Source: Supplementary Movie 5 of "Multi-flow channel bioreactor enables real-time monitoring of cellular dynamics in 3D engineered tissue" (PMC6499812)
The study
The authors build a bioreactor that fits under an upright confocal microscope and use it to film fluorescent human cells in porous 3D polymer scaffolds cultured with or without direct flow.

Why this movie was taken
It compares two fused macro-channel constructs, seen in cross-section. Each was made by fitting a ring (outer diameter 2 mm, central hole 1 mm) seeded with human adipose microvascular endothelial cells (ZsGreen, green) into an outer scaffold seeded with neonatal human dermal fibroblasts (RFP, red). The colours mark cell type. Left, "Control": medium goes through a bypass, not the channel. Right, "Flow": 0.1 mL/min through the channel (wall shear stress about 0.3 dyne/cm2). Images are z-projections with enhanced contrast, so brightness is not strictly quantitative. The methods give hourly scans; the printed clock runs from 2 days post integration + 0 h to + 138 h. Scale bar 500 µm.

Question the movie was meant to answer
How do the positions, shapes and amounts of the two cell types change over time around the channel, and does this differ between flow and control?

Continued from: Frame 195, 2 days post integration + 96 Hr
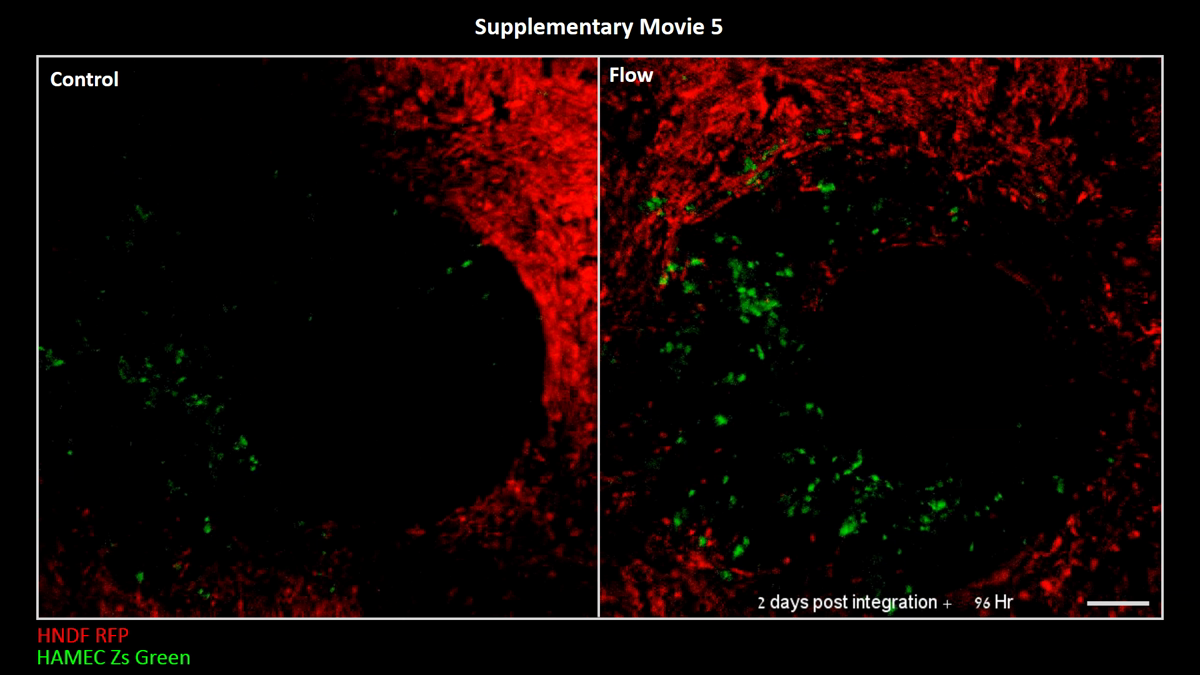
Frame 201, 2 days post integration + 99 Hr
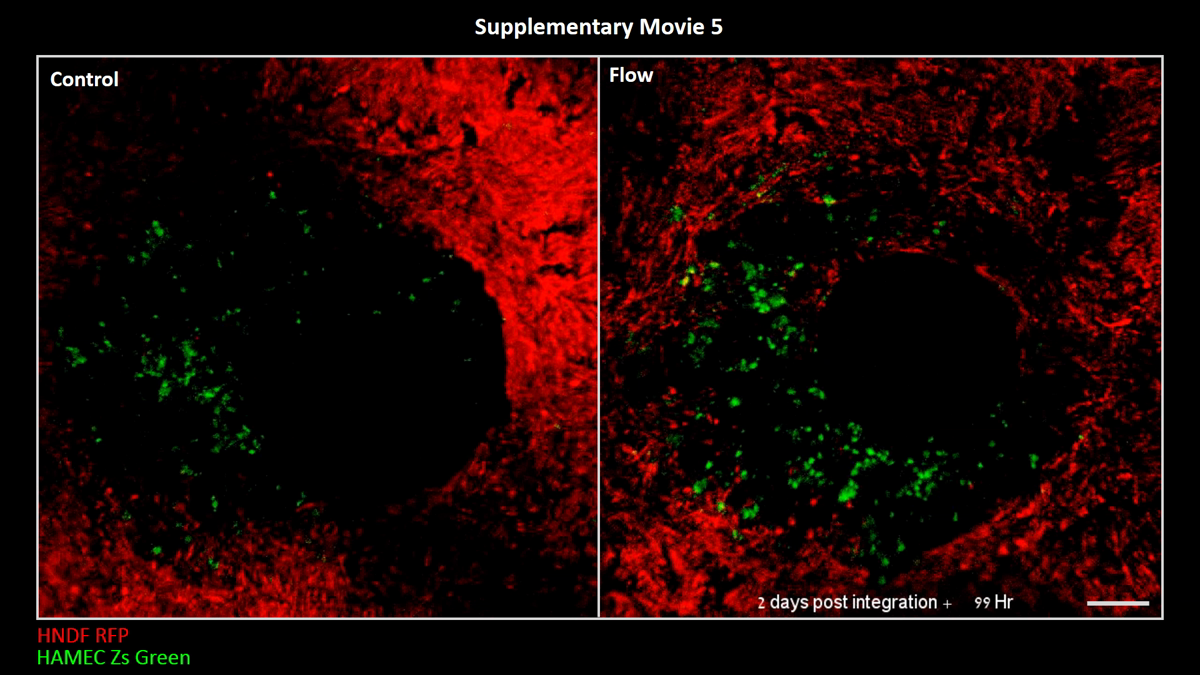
Endothelial cells are still present in the control ring, which supports loss from the imaged depth, rather than death, as the cause of the 96 h drop. Cells return in the same patches by 97 h, are clearest at 98 h and dim slightly at 99 h, too fast for division. They remain short and scattered, without a network, and the ring beside the dense fibroblast sheet is nearly empty. Along the upper far side that sheet keeps its sharp edge near the ring's outer border, so any fibroblast entry there is small. At 99 h all structures in both constructs draw together by about 12% in one hour, in proportion to their distance from the centre. That is a change of magnification, not tissue contraction, so the smaller openings at 99 h do not mean that either channel has narrowed.

Under flow, fibroblasts again trace the channel's upper rim and now part of its far side. Their sudden return at 97 h reflects detection, but persistence through 99 h supports a settled, incomplete fibroblast lining, probably guided by the scaffold edge. Endothelial clusters stay mostly behind the rim and along its lower side. Mixed spots at the ring's outer border also return, so I dismissed possible contact there too readily at 96 h, though overlap in depth remains possible.

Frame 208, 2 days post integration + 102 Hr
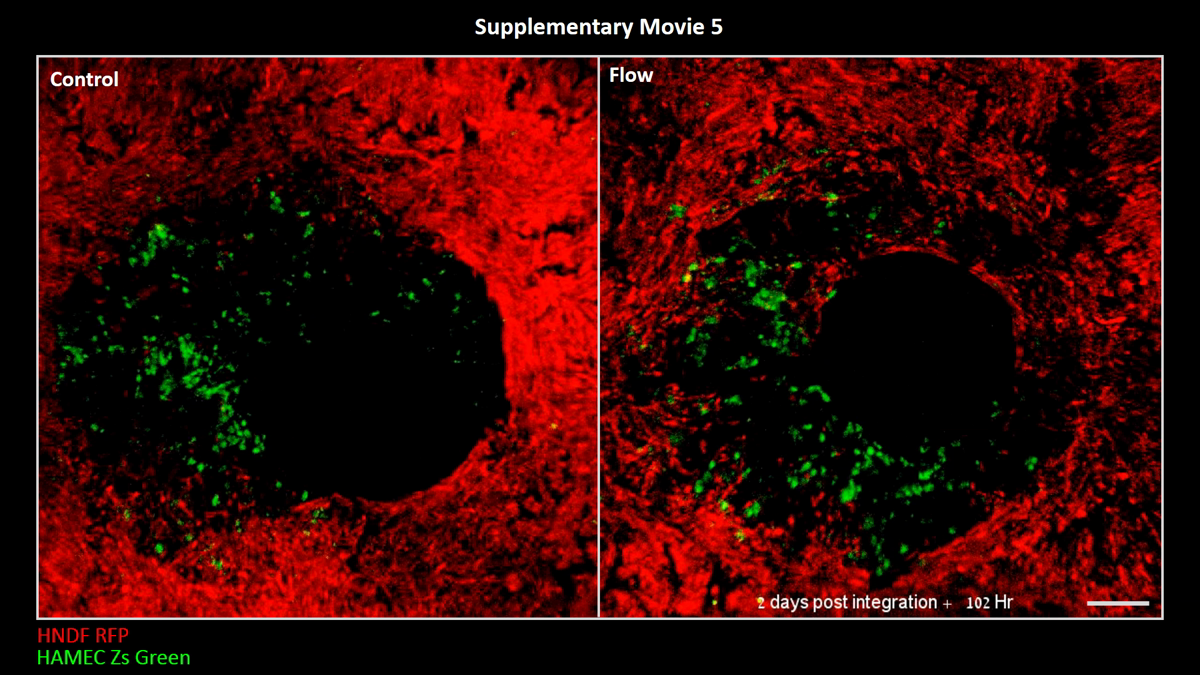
Fibroblasts now prove to surround the control ring on nearly all sides, so a dense fibroblast layer forms without channel flow. Their signal rises steadily from 99 to 102 h, above and below the ring together, while cell positions barely change; this is too fast for growth, so the imaged layer is probably coming back into reach. Along the lower edge of the dark central region, control fibroblasts form a smooth, thin border, probably spread along a scaffold surface and held under tension. On the lower far side this border lies about where the channel's own rim was early in the movie, so control fibroblasts have probably reached the channel where the endothelial ring was thinnest. Scattered fibroblasts also appear within the ring's upper and outer parts, so I understated control entry at 99 h.

Control endothelial cells brighten in the same patches and sparse spots, again arguing against wholesale death. They remain short clusters, without a network.

Under flow, the fibroblast arc becomes more continuous over the channel's upper rim and down its far side, supporting a settled partial lining. Endothelial cells keep their places behind the rim. An inner fibroblast border is therefore not unique to flow; the flow construct differs in its arc over the upper rim, with thinly populated ring still behind it.

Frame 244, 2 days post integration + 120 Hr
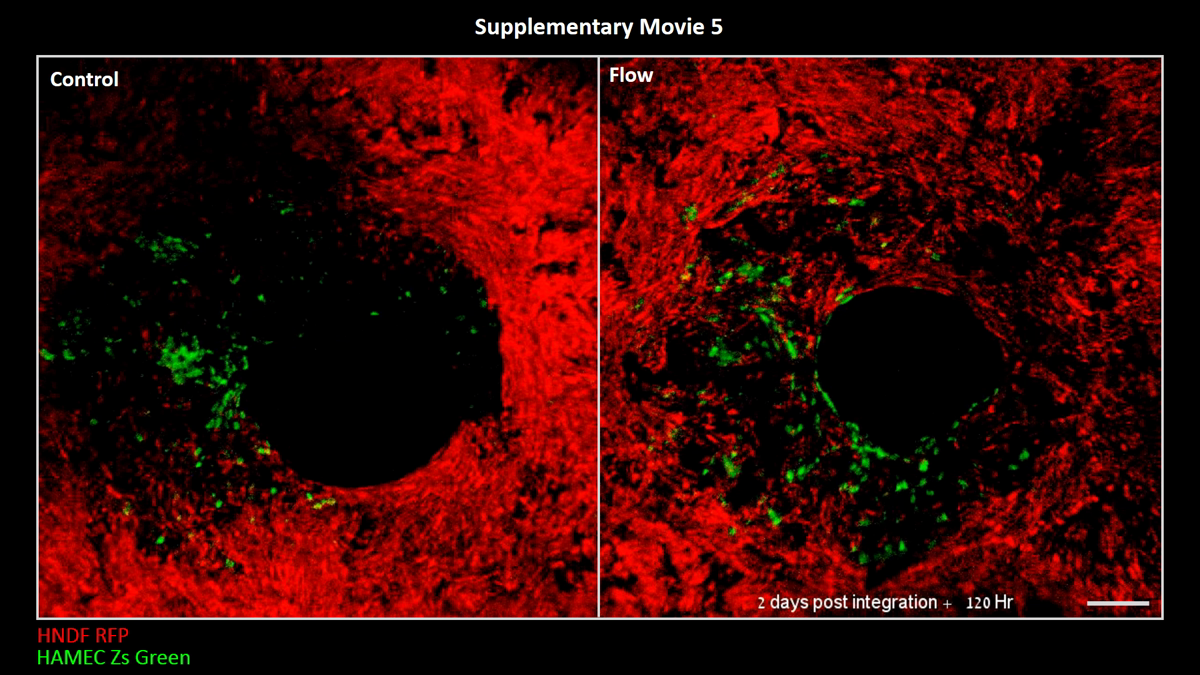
Under flow, endothelial cells are beginning to line the channel while the opening narrows. Short, thin segments appear along the lower rim from about 104–108 h, together with a few cells on the upper shoulder; by 117–120 h they extend up the side facing the main clusters and along the lower part of the far side. They probably migrated from neighbouring clusters and flattened onto the luminal surface, perhaps helped by shear and fibroblast matrix, though a slow depth shift may reveal some. The lining is broken, and this section cannot show alignment along the flow.

The fibroblast band at the upper rim thickens and moves steadily inward, and the opening loses about a fifth of its diameter and becomes smoother. Cell accumulation and contraction could do this; cells farther out move inward less. Fibroblasts also mingle with endothelial cells beside the channel.

In the control, the lower fibroblast border also advances toward the dark centre, by roughly 0.15 mm, while the far edge stays put, so some inward movement does not need channel flow. Control endothelial cells remain in a compact patch, with a few at the lower edge but no comparable lining; fading of both cell types above them suggests lost detection. The thin endothelial lining is now the clearest difference under flow.

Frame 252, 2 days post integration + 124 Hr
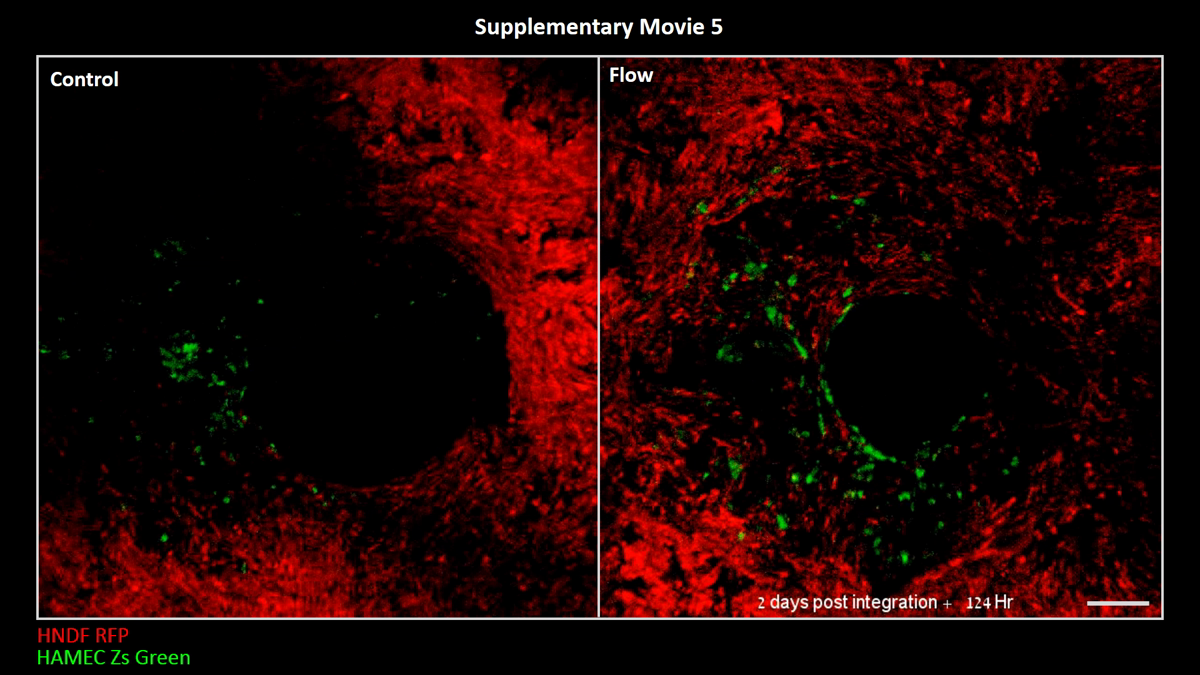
Under flow, the partial endothelial lining holds while the ring around it draws slightly inward. Endothelial cells on the main-cluster side and on the far side move toward the channel from opposite directions, which a simple sideways shift of the view would not produce. Fibroblast contraction pulling on the scaffold and neighbouring cells is a likely cause, but a tilt of the construct is possible. Cells in the outer ring move too, by about half as much, so the pull may reach beyond the rim; the opening itself shrinks by only a few per cent. The lining stays broken, with its clearest segments along the lower and cluster-facing rim. As saturation falls, the fibroblast band at the upper rim resolves into strands following its curve, consistent with circumferential tension.

In the control, fibroblasts and endothelial cells fade together hour by hour, but the survivors keep their places, and both cell types dim under flow as well. That fits lost detection, not four hours of death. Its mixed spots at the lower edge now look endothelial, so the earlier mixing there partly reflected overlap. No control lining appears.

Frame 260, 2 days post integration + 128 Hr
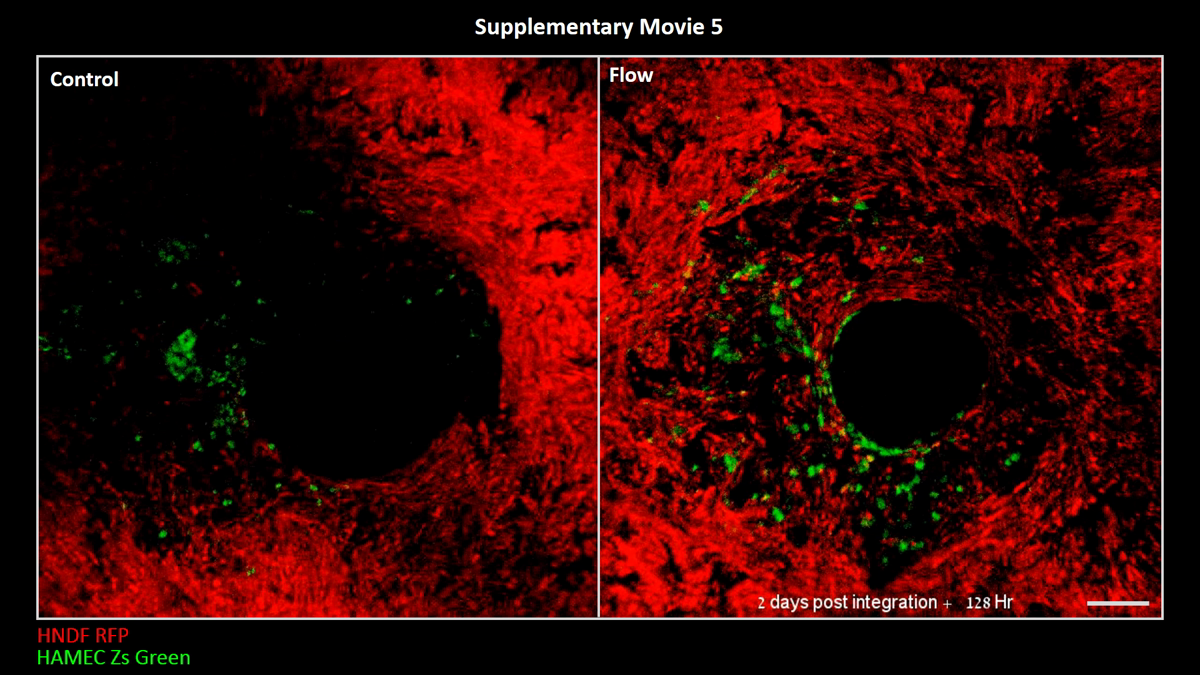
Under flow, the channel wall is tightening into a layered, vessel-like rim. Endothelial cells now form a thinner, more continuous line along the lower and cluster-facing edge and up onto the upper shoulder. Fibroblast strands lie just behind them, and the far side remains mainly fibroblast. The opening becomes slightly smaller, with its upper and lower edges both drawing inward, which favours circumferential fibroblast tension over the simple shift or tilt I left open at 124 h. Endothelial cells probably flatten against this smoother surface, although better detection also makes the lining look more complete.

Fibroblasts brighten in both constructs, mostly by 126 h, too fast for proliferation. Control endothelial cells brighten in their old places too, supporting lost detection rather than death at 124 h. Their main patch now looks like a loose ring of cells, probably around a scaffold pore, and this does not establish a lumen. The control fibroblast sheet edges slightly inward as well, so contraction or spreading may not need channel flow, but still no endothelial lining forms there.

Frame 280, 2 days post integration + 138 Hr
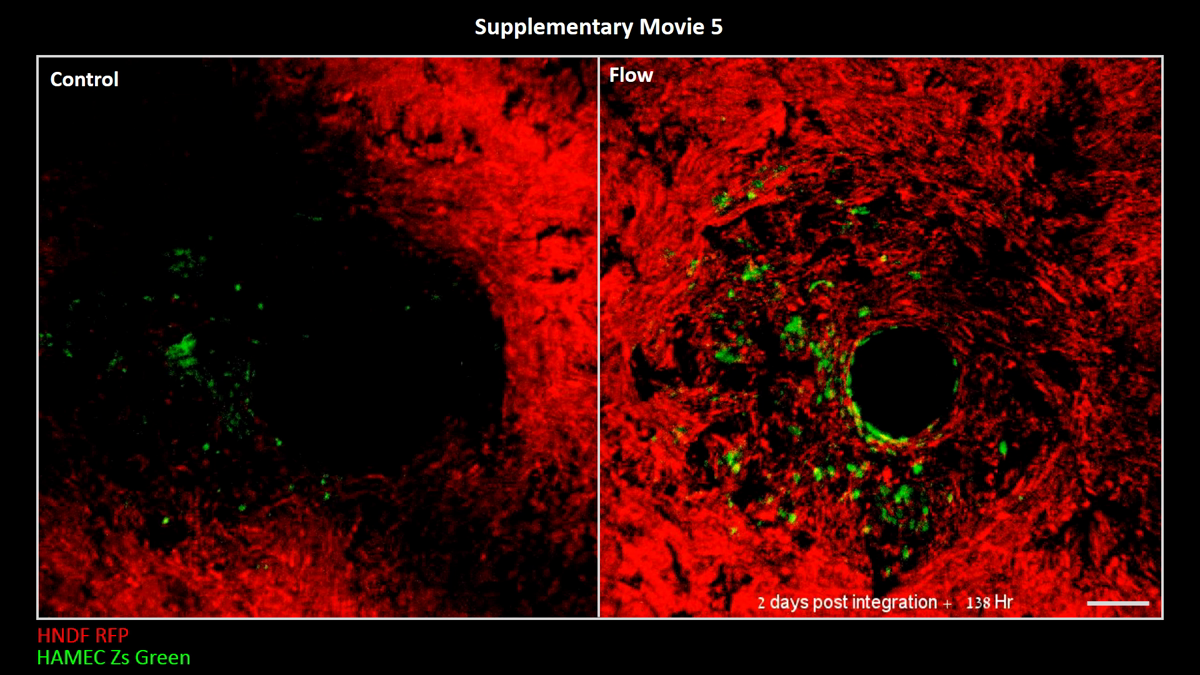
Under flow, the construct closes down on its channel like a contracting vessel wall. The opening loses nearly 30% of its diameter in 10 h, about twice as fast as over the previous 8 h and from all sides, while cells farther out are drawn in less. This fits fibroblasts at the rim pulling circumferentially, probably by actomyosin tension, with cell accumulation thickening the wall; a depth shift alone would not readily explain such progressive, concentric closure. Human dermal fibroblasts filling scaffold pores also behave like tensioned chords, and that model predicts faster closure as the remaining opening becomes more curved (PMC3764044).

Endothelial cells line nearly all of the cluster-facing rim and most of the lower rim. From about 131 h a few segments appear higher on the far rim, but the far and upper rim stay mainly fibroblast, so just over half the perimeter is lined at 138 h. The lined length does not grow; the shrinking perimeter crowds existing cells together, so new recruitment need not be invoked. Close apposition to fibroblasts probably explains much of the mixed signal at the rim. If flow stays constant and narrowing extends along the channel, wall shear would rise about two-and-a-half to threefold, possibly reinforcing the lining.

Control endothelial cells form no lining, and no concentric closure is seen. Its lower fibroblast edge creeps inward by only about 0.05 mm while its far edge does not advance, so any contraction without flow is much weaker.

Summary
The construct models a vessel wall: endothelial cells start in a ring around the channel, with fibroblasts outside. Fibroblasts can supply growth factors, matrix and contractile force, while flow adds shear and improves transport.

At 0 h, endothelial cells were scattered and fibroblasts barely detectable. By 71 h, fibroblasts formed dense tissue outside both rings, while flow endothelial cells had thinned into separate clusters. The control endothelial population had nearly vanished from view, but its return at 95 h, when both constructs shifted together, shows that much of this was lost detection rather than death.

Under flow, a few fibroblasts settled at the channel's upper rim from about 64–66 h and formed a persistent arc by 95 h. Endothelial segments lined parts of the rim by 117–120 h and just over half of it by 138 h. Meanwhile the opening closed concentrically, losing about a fifth of its diameter between 102 and 120 h and a further third or slightly more by 138 h, probably through fibroblast tension and cell accumulation. The control kept endothelial clusters without a lining. Its lower fibroblast border moved inward by about 0.2 mm between 102 and 138 h, mostly before 120 h, but it showed no concentric closure.

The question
The movie answers this partly. Position and shape differ clearly at the end. Under flow, at 120 and 138 h, fibroblasts fill the ring and circle the channel, with thin, flattened endothelial cells along parts of its inner edge. Control fibroblasts form dense outer tissue and a smooth border on part of the dark central region, probably reaching the channel on its lower far side, while endothelial cells stay mostly in short clusters.

Amounts are not answered reliably. Fibroblasts expand in both constructs, but hourly brightness changes run in parallel in the two constructs, and the 71 and 95 h control frames show how strongly depth affects apparent numbers. Magnification also drops by about 12% at 99 h while the printed bar stays the same, so openings can be compared only within each side of that point and absolute sizes are approximate. With one unequal starting pair, and shear coupled to transport, the movie cannot establish flow as the cause or identify the mechanism.

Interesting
1. The flow channel narrows from all sides, faster after 128 h. I am confident of this in the imaged section, less so that contraction drives it. Bone-forming cells laid down tissue inside 1 mm circular pores, which a model of tensile cells on curved surfaces can explain (PMC3350529), and the control's lower border also moved inward, so a flow-independent contribution is likely. Inhibiting myosin or proliferation would separate tension from cell accumulation; imaging along the channel would test depth effects. At constant flow, the 120–138 h narrowing would raise wall shear about three- to fourfold if it extended along the channel.

2. Fibroblasts settle at the rim before the endothelial lining appears, so they may provide its matrix or smooth surface. The order is fairly clear here, but dependence is a guess. In the study's other flow construct (Supplementary Movie 4), endothelial cells gather along one side of the channel before a fibroblast arc is evident, which argues against strict dependence. Fibroblast-free rings and matrix staining under flow would test it.

3. The lined fraction of the rim rises from about two-fifths at 120 h to just over half at 138 h, but the lined length does not increase, so crowding on a shrinking perimeter could explain the late gain. The first flattened segments, before 120 h, fit recruitment from neighbouring clusters better. My confidence is low to moderate. Photoconverting ring cells, with division and death markers, would reveal their fate.

